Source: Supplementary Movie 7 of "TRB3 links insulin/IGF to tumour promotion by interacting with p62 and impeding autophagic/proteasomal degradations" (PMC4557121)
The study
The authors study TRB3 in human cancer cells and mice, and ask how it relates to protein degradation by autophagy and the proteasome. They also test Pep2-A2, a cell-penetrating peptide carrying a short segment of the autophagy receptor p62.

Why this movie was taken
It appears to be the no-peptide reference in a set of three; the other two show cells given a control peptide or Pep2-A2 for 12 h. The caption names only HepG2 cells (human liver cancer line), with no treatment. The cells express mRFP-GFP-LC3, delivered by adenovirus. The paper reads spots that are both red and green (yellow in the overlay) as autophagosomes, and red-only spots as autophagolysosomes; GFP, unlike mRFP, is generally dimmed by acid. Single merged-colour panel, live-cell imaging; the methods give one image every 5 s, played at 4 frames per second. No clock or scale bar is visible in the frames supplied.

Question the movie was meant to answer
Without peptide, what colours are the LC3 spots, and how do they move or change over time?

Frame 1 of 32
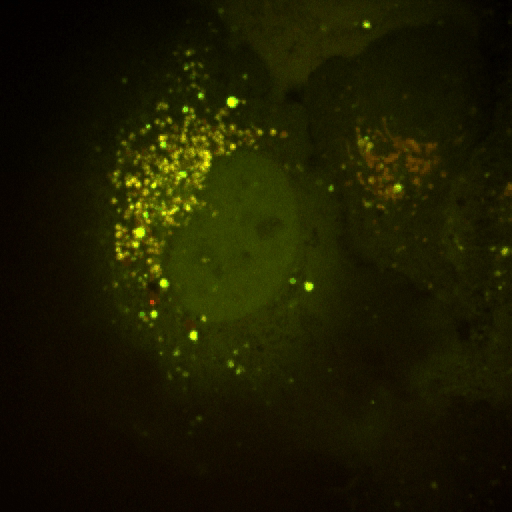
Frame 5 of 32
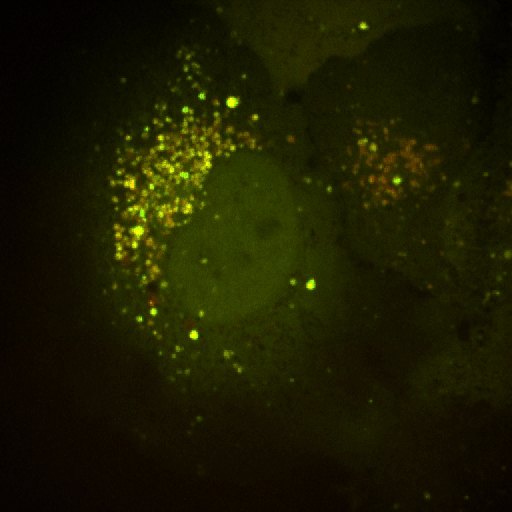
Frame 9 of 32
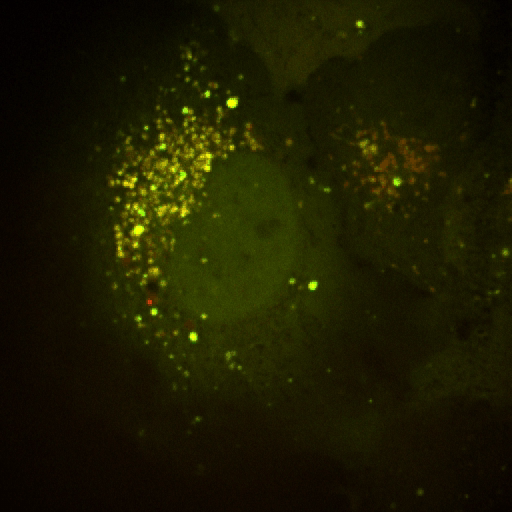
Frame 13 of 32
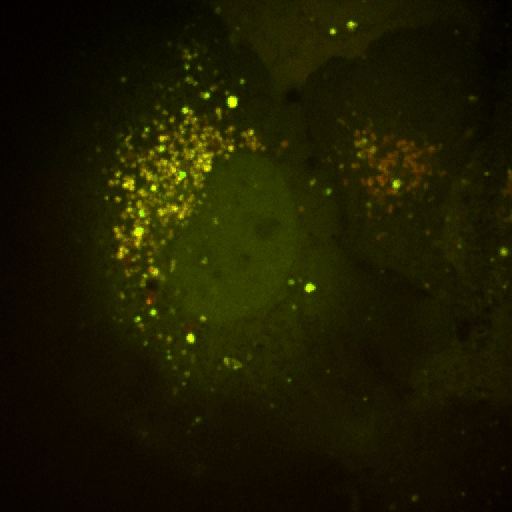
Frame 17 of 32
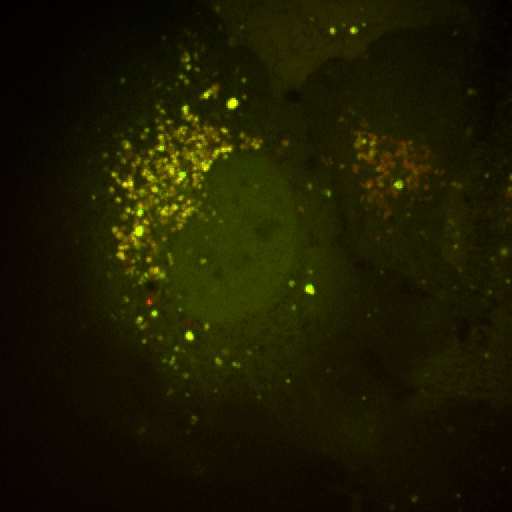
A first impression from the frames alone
The GFP:mRFP balance is graded by position and size, not one uniform dual-signal class. Seen: isolated peripheral vesicles and the largest bodies are GFP-rich throughout. Most small vesicles in the store have more mRFP relative to GFP, and the loose tip of the store facing the neighbouring cell is mRFP-richer still. Established: GFP is dimmed by acid and autophagosomes often move toward the perinuclear region. Inference: the store may consist largely of partly acidified intermediates (amphisomes or weakly acidic autolysosomes) rather than autophagosomes, so the two-class scoring would hide a stage at which vesicles accumulate. Saturation of bright bodies and slow mRFP maturation in recently made protein are alternatives.

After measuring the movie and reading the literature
Crowded vesicles near nucleus look slightly redder
In one untreated liver-cancer cell, autophagy vesicles crowded beside the nucleus give about 30% less green light relative to red than scattered outer vesicles; mild acidity would explain it, but that was never tested and only some other cells show the same pattern.

The first reader proposed that LC3 vesicles in an untreated HepG2 cell are not one uniform yellow class: green outside, redder in the perinuclear store, redder still at its tip, with the largest bodies green. The tests that would show acidity (neutralisation, a lysosome marker, raw two-channel data) are unavailable, so only the colour pattern can be judged.

Seen: in this one cell the positional part is real. After removing clipped spots and local background, vesicles below the nucleus and on its far side have log2 GFP/mRFP of +0.51 and +0.44 against 0.00 in the store, in 32 of 32 frames and at matched brightness. Label shuffling never reproduced it. The sign survives five background models, although the most conservative reduces the gap to 0.30. The tip is marginal, resting on about ten vesicles. The size rule fails: unsaturated isolated spots become slightly less green with size, and most large bodies are clipped.

It is not general. Of 13 cells in six movies, 4 show the crowding gradient in every frame under both backgrounds: this cell, its neighbour and two control-shRNA cells. Four more show it in frame 1 with local background but less reliably otherwise, four show none and one is reversed.

Vesicle colour is stable. Only 1 of 124 tracks lost 0.4 units, although a simulated loss of 0.5 would be caught in 84%; just two tracks entered the store. The movie therefore shows no vesicle maturing, and it is short.

Outer vesicles have about the ratio of diffuse LC3, store vesicles less green, and red-only spots are about 1% here against 55% in the Pep2-A2 cell. Weak acidification, or a mix of neutral and acidified vesicles, is my leading inference at about 0.5. EGFP persists at pH 6.0-6.5. Immature mRFP in new protein predicts the same outer-cytosol match, and haze in the crowded store may contribute; neither is excluded.

The paper prints what appears to be this field as Fig. 7g Control, yet I found only two-class language and no ratio or position analysis. The idea is established elsewhere: neurons with this reporter show neutral distal, poorly acidified proximal and acidic perikaryal vesicles, with a warning about yellow autolysosomes. In HEK cells and astrocytes the polarity is opposite. This is a modest instance of a known kind, and mainly a caution about counting every yellow spot as an autophagosome. Bafilomycin with LAMP1 on raw data would settle it.

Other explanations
1. Label age (about 0.2). New LC3 carries less mature mRFP, so young outer vesicles copy the cytosol and older clustered ones redden, or lose GFP to degradation, without a pH difference. It predicts the same match between outer vesicles and cytosol; imaging began about 24 h or more after infection. Nothing here excludes it. The stable colours over about 2.5 min fit it as well as they fit slow acidification.

2. Optics, haze and background (about 0.2). For: the gap falls from about 0.5 to 0.30 with off-cell background, and in 4 of the 8 cells with a local-background gradient it loses significance or had none left once background changed, or is unstable; the diffuse pool is also less green at the bottom of the nucleus (0.43 v 0.59). Against: that shading is opposite in sign to greener lower vesicles; in the main cell the gap survives brightness matching and regression on brightness, background and area (+0.34) and the crowding gradient survives both backgrounds.

3. Saturation (below 0.05 for position): clipped spots were removed. It does defeat the claim about the largest bodies.

4. A different LC3 substrate, such as aggregates, for bright greener bodies: untested.

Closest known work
Nearest: PMC9174056 (passages opened). mRFP-eGFP-LC3 in neurons: autophagosomes distal, poorly acidified autolysosomes more proximal, acidic ones near the cell body; warns that yellow autolysosomes are misread as autophagosomes; scores hue per vesicle. Same reporter, ordering and warning; it adds a lysosomal marker and drug test. Left as new here: only a per-vesicle ratio map in HepG2, detailed in one cell, without those tests.
PMC8732932 (passages opened): tandem LC3 in HEK293T and astrocytes; neutral central, acidic peripheral (opposite polarity); acidity and LAMP1 can be uncoupled.
PMC4207750 (passages opened): EGFP visible at pH 6.0-6.5; no position analysis.
PMC8534269 (passages opened): RFP-GFP-LC3 position maps in HEK cells, two classes; both classes peak at the same places.
PMC4906411 (abstract only): autophagosomes move to the perinuclear region to mature.
PMC12864862 (abstract only): perinuclear lysosomes more acidic.

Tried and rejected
Size rule: unsaturated isolated spots go weakly the other way. Tip redder than store: about ten vesicles, background-dependent. General rule across cells: robust in 4 of 13, reversed in 1. Vesicles changing colour during the movie: 1 of 124 tracks fell. Mixture v continuum: undecided. Saturation, brightness, local background and channel shift as sole cause in the main cell: did not remove the effect. An earlier combined script returned nothing and was rerun in two parts.

